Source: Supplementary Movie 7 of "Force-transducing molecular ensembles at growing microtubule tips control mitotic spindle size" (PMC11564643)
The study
The authors ask how microtubules, the minus-end directed motor HSET and the EB proteins, which bind growing microtubule plus ends, contribute to the forces that set mitotic spindle size. They use purified proteins, simulations and living human cells.

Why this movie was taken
It is a control for the live-cell experiments, which use π-EB1 H1299 cells, a human line carrying a light-sensitive (optogenetic) version of EB1. Here the cells are in interphase and are exposed to blue light. One fluorescence channel is shown in green; the caption implies that it reports EB1, but the exact fluorescent tag is not stated. Single panel. The printed clock runs from 00:00 to 00:50, read here as minutes:seconds, so about 50 s, roughly one distinct image per second. In the paper's metaphase recordings the first time point was taken before blue light and the rest during it; whether this also holds here is not stated. Scale bar 15 µm.

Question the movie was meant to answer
Does the distribution of the green signal in the cells change during exposure to blue light, and if so how, where and how fast?

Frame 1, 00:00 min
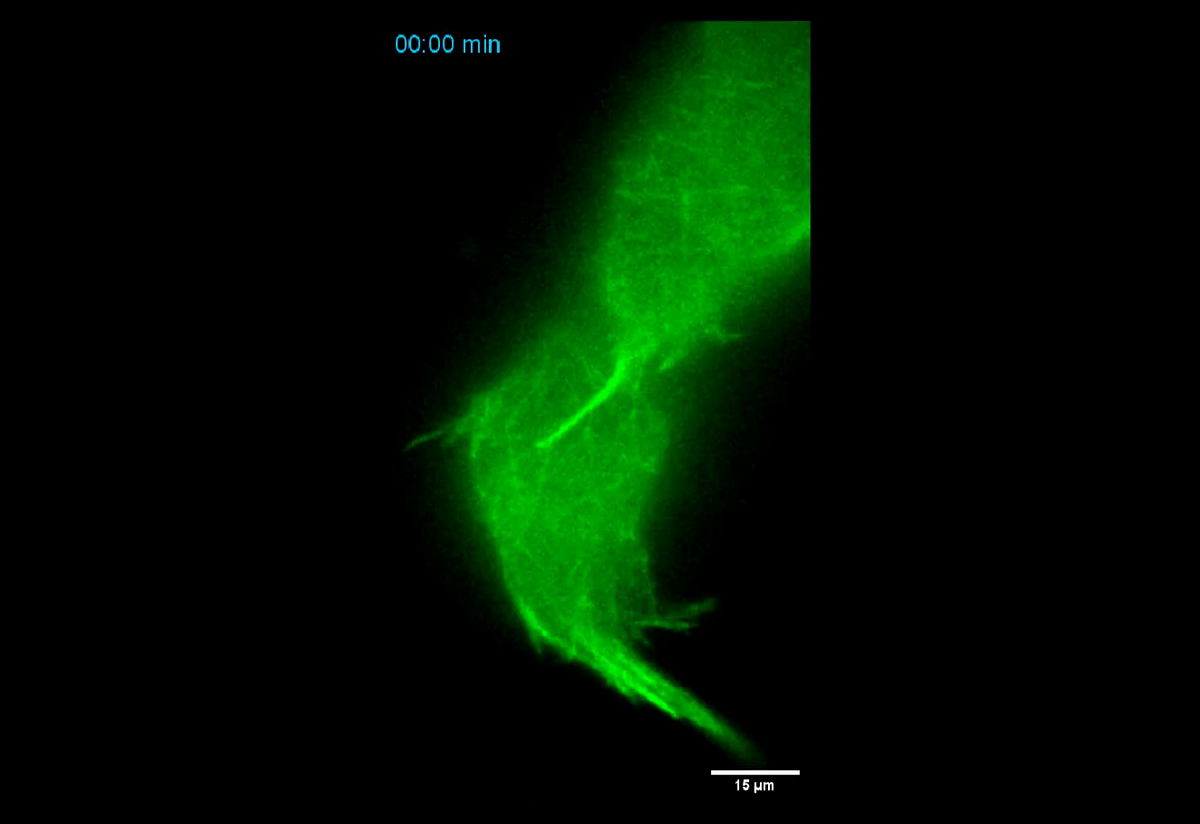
These are interphase H1299 lung-cancer cells, in which microtubules continually grow and shrink. EB1 normally recognises the freshly added tubulin near growing plus ends, binding and unbinding within seconds, so its accumulation forms moving comets. Its C-terminal half recruits other proteins to those ends. From earlier work, π-EB1 splits these functions: the microtubule-binding and C-terminal halves are joined by a LOV2–Zdk1 pair that blue light separates, reversibly and within seconds. Light should therefore release the C-terminal half into the cytoplasm, while the other half can still bind microtubules. The experiment asks whether the signal redistributes that way; the answer depends on which half carries the tag, which is not stated.

At the start, two neighbouring cells hold much of the signal as a diffuse cytoplasmic pool, with fine filaments crossing it. Signal is strongest in the bundled fibres of the lower cell's tapering tail, and along a linear structure where the cells meet; thin spikes project from the edges. Distinct comets are hard to pick out. The filaments may be microtubules decorated along their length, but the spikes and bundles could also be retraction fibres or other thin, protein-rich protrusions. Whether blue light has already acted is unknown, particularly if imaging this tag itself requires blue excitation.

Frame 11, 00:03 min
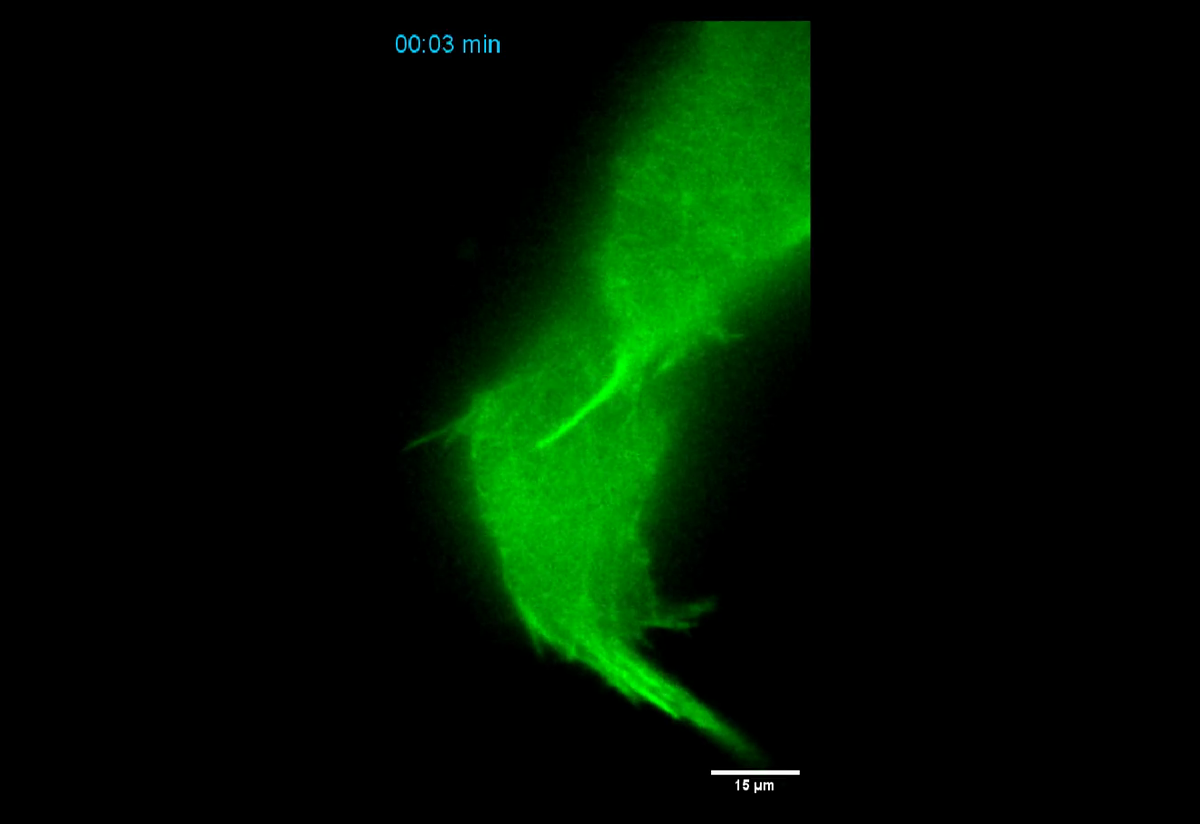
The tagged EB1 appears to be leaving the microtubules and joining the soluble pool. In both cells the fine filaments and small puncta fade progressively, losing roughly a third to a half of their contrast by 3 s, with the longest still recognisable. Both cell bodies stay equally bright for about the first two seconds, then rise together by about 5–8% as the cytoplasm between the filaments becomes more even. Bleaching alone would not brighten the cytoplasm, and a simple loss of focus is less likely because the edge spikes stay almost as narrow.

This timing fits light opening the LOV2–Zdk1 link, whose half-life in other work shortens from about ten seconds to under one as blue light strengthens (PMC6488292). In earlier π-EB1 lines the tag sits on the C-terminal half, which leaves growing ends within seconds of light (PMC9917429), so that half is probably what is seen here. The microtubules themselves may well remain, since only the tag is seen.

The tail bundles have not dimmed, and the line between the cells stays bright, although it is near the top of the display range, where a small loss would not show. These may be protein-rich protrusions or folds, or bundles that release EB1 more slowly.

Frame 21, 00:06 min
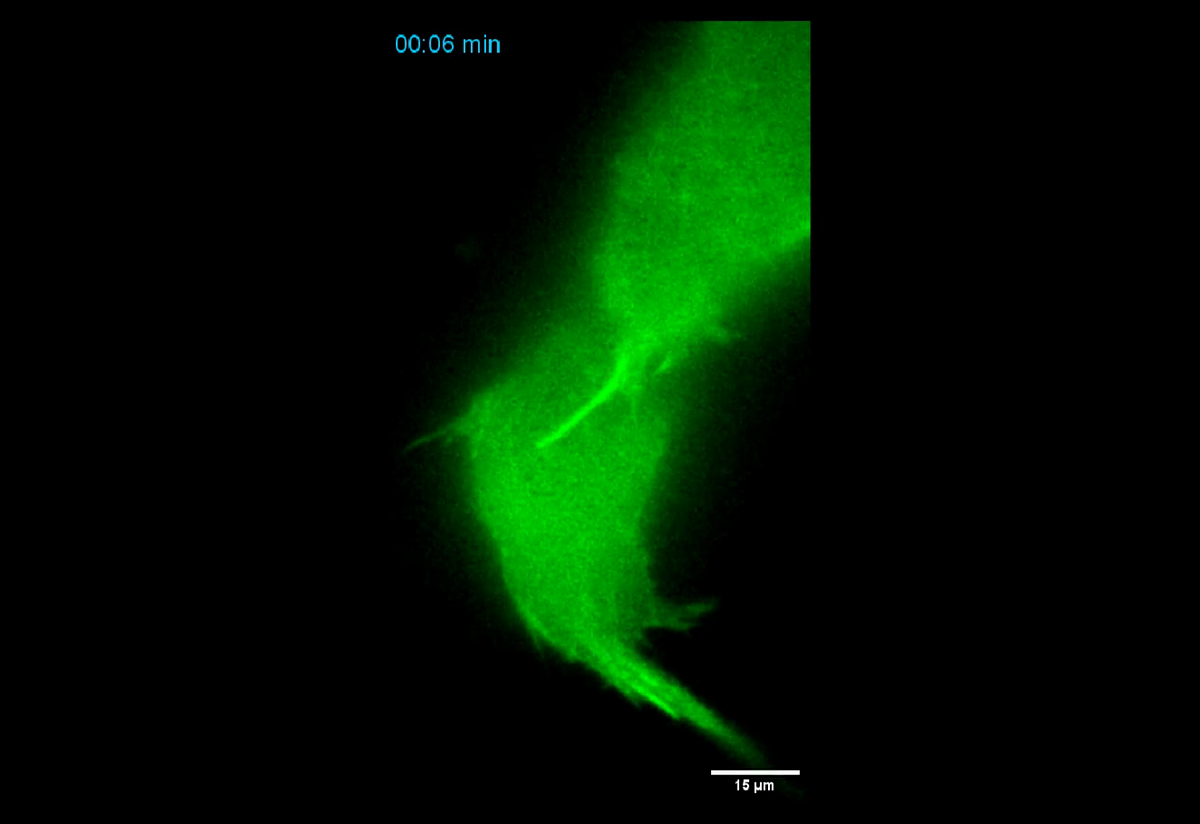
The release of tagged EB1 from microtubules continues but is not finished. The remaining filaments and puncta in both cells fade further, to somewhat under half of their starting contrast, and are now hard to tell from fine-grained noise. Loss without replacement is what would be expected if blue light keeps opening LOV2–Zdk1 links. No comets reappear.

Both cell bodies go on brightening, so the signal is not simply being destroyed. They are now about 11–18% brighter than at the start, more than the thin filaments alone seem able to supply. Protein moving in from thin regions, a small focus change or a brighter tag after release may therefore contribute. A freely diffusing protein would follow cell thickness, which may be why the thick centre of the lower cell is brighter than the thin margin beside the tail.

The contact line and main tail fibres persist, but the outer spikes and finer tail strands soften and the root of the tail begins to dim. They may hold some releasable EB1, or the focus may be shifting slightly; even so, the sharp contact line makes focus alone an unlikely explanation for the filament loss.

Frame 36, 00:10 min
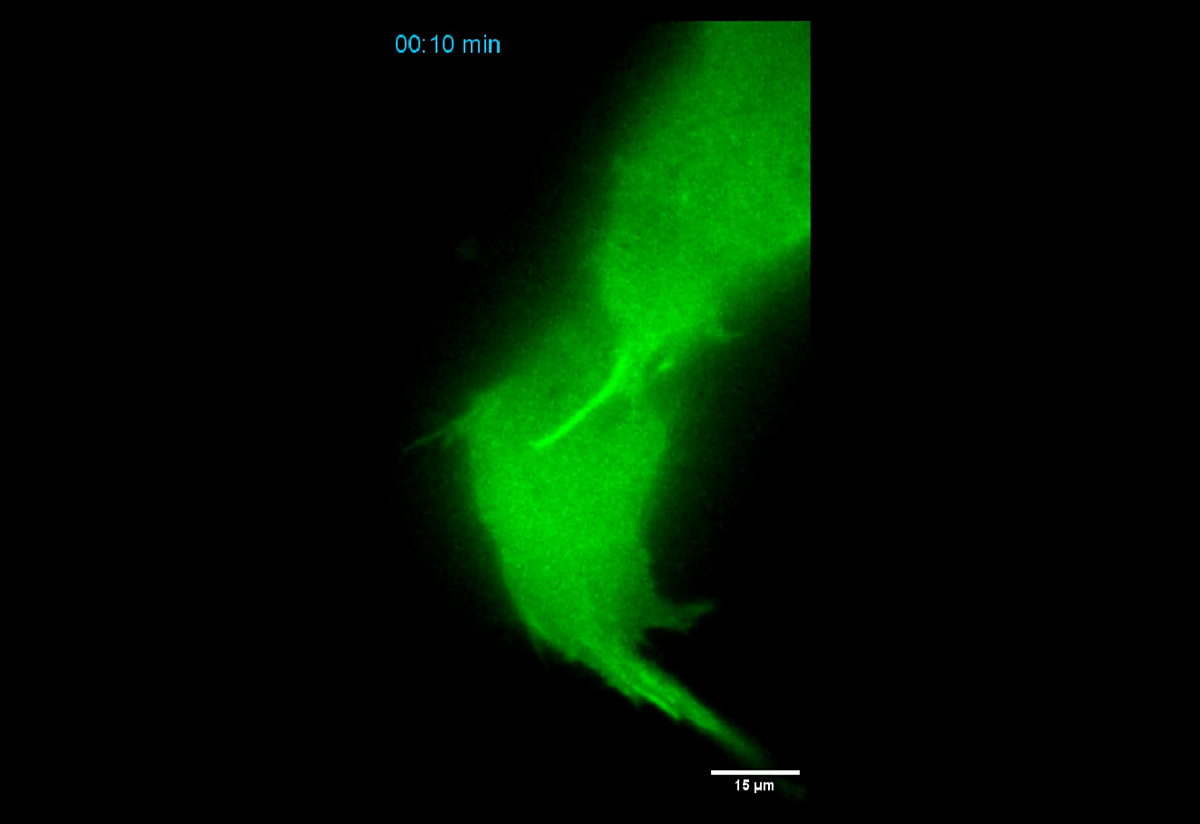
The tagged EB1 now approaches a mostly soluble state. The faint remnants of filaments keep fading over these four seconds, to about a quarter of their starting contrast, and neither cell regains filaments or comets. The cytoplasm is almost featureless apart from fine grain and an isolated bright speck in the upper cell. Microtubule release in the cell bodies has therefore largely run its course by about ten seconds, and continued light is probably opening LOV2–Zdk1 links faster than they can re-form.

The tail of the lower cell now changes most: it loses about an eighth of its signal, its strands lose contrast, and a faint patch becomes clearer several micrometres beyond its original tip. The centres of both cells brighten a little more. EB1 may be leaving the bundled tail and spreading into the cell body and the far end of the tail, but a small focus drift would produce much the same pattern, and the widening edge spikes suggest that some occurs. The contact line stays bright, while the brightening cytoplasm beside it reduces its contrast.

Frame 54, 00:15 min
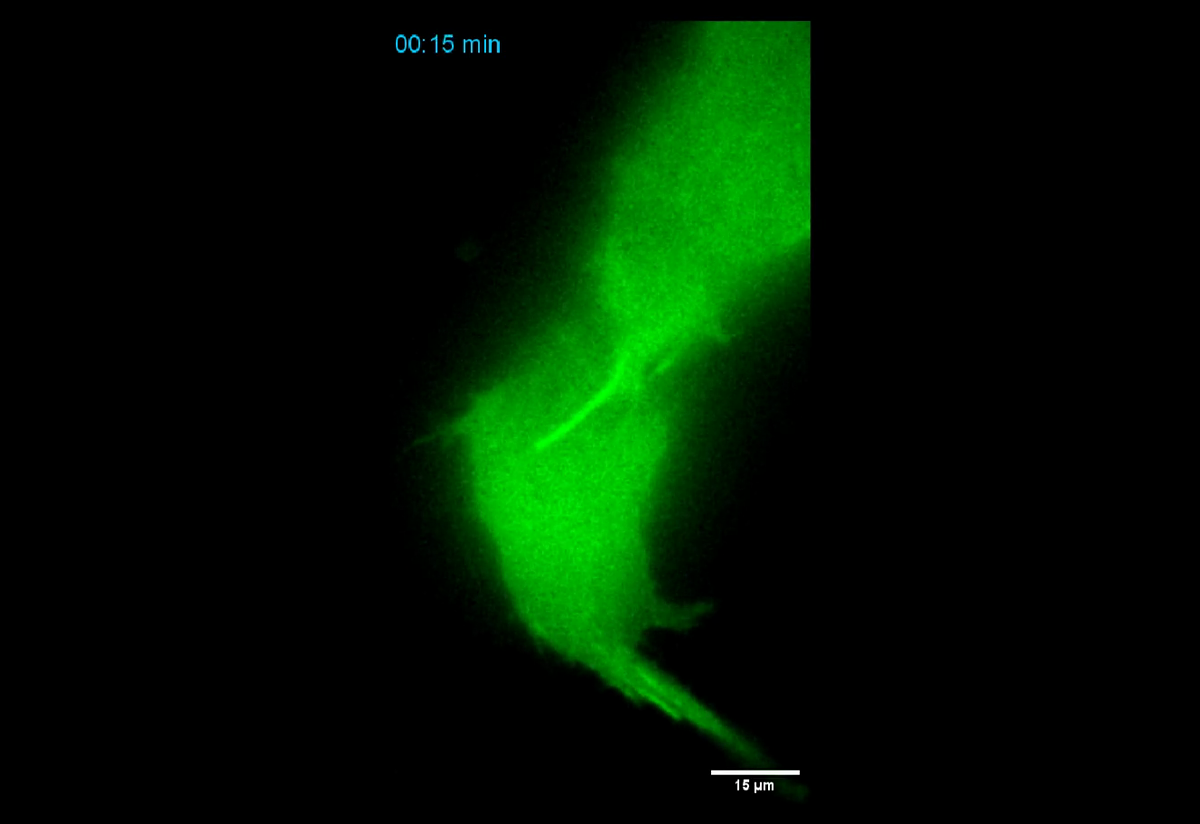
The tagged EB1 stays in its soluble state, and no filaments or comets return to either cell over these five seconds. Because new plus ends should keep forming if microtubules are still growing, their continued invisibility suggests that few carry the tagged half, as expected if blue light keeps the LOV2–Zdk1 link open. Microtubule growth itself is not reported here.

The lower cell's thick centre brightens slightly further, while the root of its tail and the spike at its far side fade. A small protein should need roughly ten seconds to diffuse across some 15 µm, so late mixing is possible, but the simultaneous softening of edge structures makes slow focus drift at least as likely.

Beside the persistent contact line, a compact bright spot becomes a short streak and the nearby spike appears shorter. These are probably small protrusion movements or focal changes, rather than EB1 rebinding microtubules.

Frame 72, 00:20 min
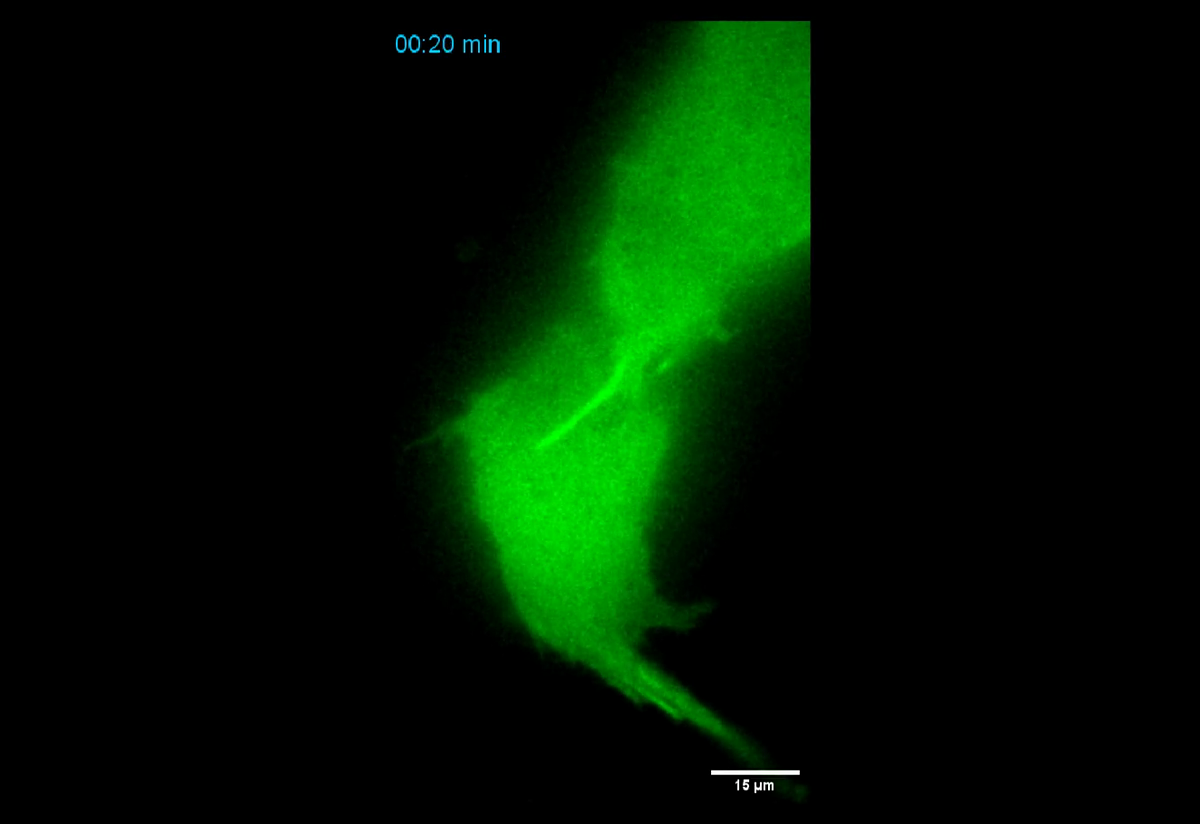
The tagged EB1 in the cell bodies is now close to a steady state: it remains soluble in both cells, and no filaments or comets return over these five seconds. Without blue light, the LOV2–Zdk1 link would be expected to re-form and EB1 to rebind microtubules, so the lasting absence of comets fits continued illumination holding the link open. Neither cell body dims, so bleaching is not removing much of the pool.

No dark nucleus stands out in either cell, but none did at the start, before most of the release. Its absence is therefore no evidence that released protein has entered the nucleus; blur from cytoplasm above and below could hide it throughout.

The lower cell's tail is not yet steady: it loses about another tenth of its signal while the thick centre gains only about 1%. Slow escape of EB1 from the bundles and focus drift remain equally possible. The contact line persists, while the streak beside it shrinks to a short spot, probably a small protrusion moving or leaving focus.

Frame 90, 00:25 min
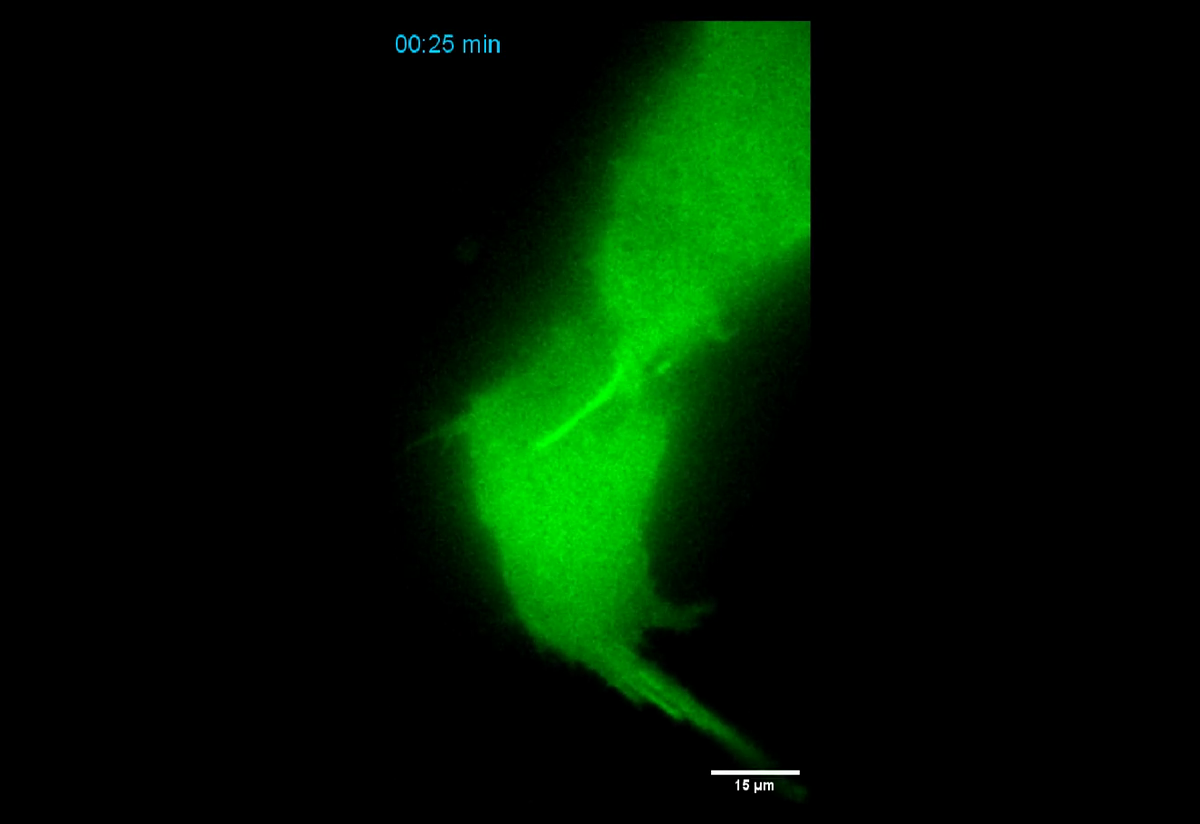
The tagged EB1 stays soluble: no filaments or comets return to either cell over these five seconds, and both cell bodies keep nearly the same brightness. About twenty seconds after most of the signal left the microtubules, the pool looks close to steady state. Diffusion should by now have largely evened out differences across a cell body, so the thick centre of the lower cell probably stays brighter because it contains more cytoplasm in depth, not because EB1 is still arriving.

The contact line keeps its position and length but looks slightly thinner and dimmer toward the junction, and the tail also dims a little. These changes are too small and slow to resemble the initial release. A shift of focus, slight bleaching or movement of a membrane fold could each explain them. The short spot beside the contact line persists with only minor changes in shape, so it gives no sign of EB1 rebinding.

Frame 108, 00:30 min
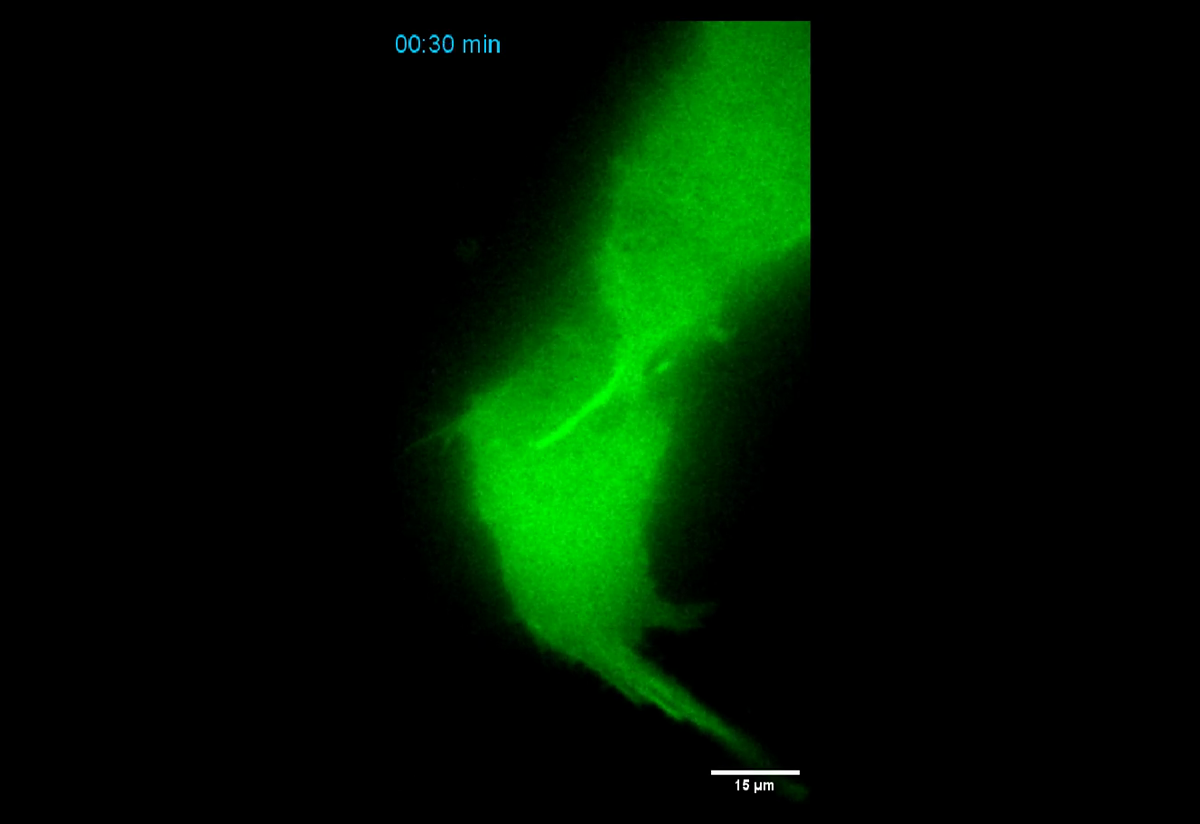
The tagged EB1 remains in its soluble state: neither cell regains filaments or moving comets over these five seconds, and both cell bodies keep nearly the same brightness. If growing ends are still forming, they have now gone about 20 seconds without visibly recruiting the tagged protein, as expected if light holds most LOV2–Zdk1 links open. A faint speck near the free end of the contact line comes and goes close to noise level, so it is not evidence of rebinding.

The tail keeps losing a few per cent of its signal, more slowly than before. The contact line keeps its length and most of its brightness, with any further loss at its junction end barely measurable. Because the cell bodies do not dim, bleaching is not a sufficient explanation for either; slow release, focus drift or membrane movement could be. Beside the line, the short spot lengthens into a streak and the dark area around it becomes a little clearer. This is probably a small gap between the cells' edges that lacks cytoplasm, reshaped by membrane movement or a slight focus change, not by EB1 binding.

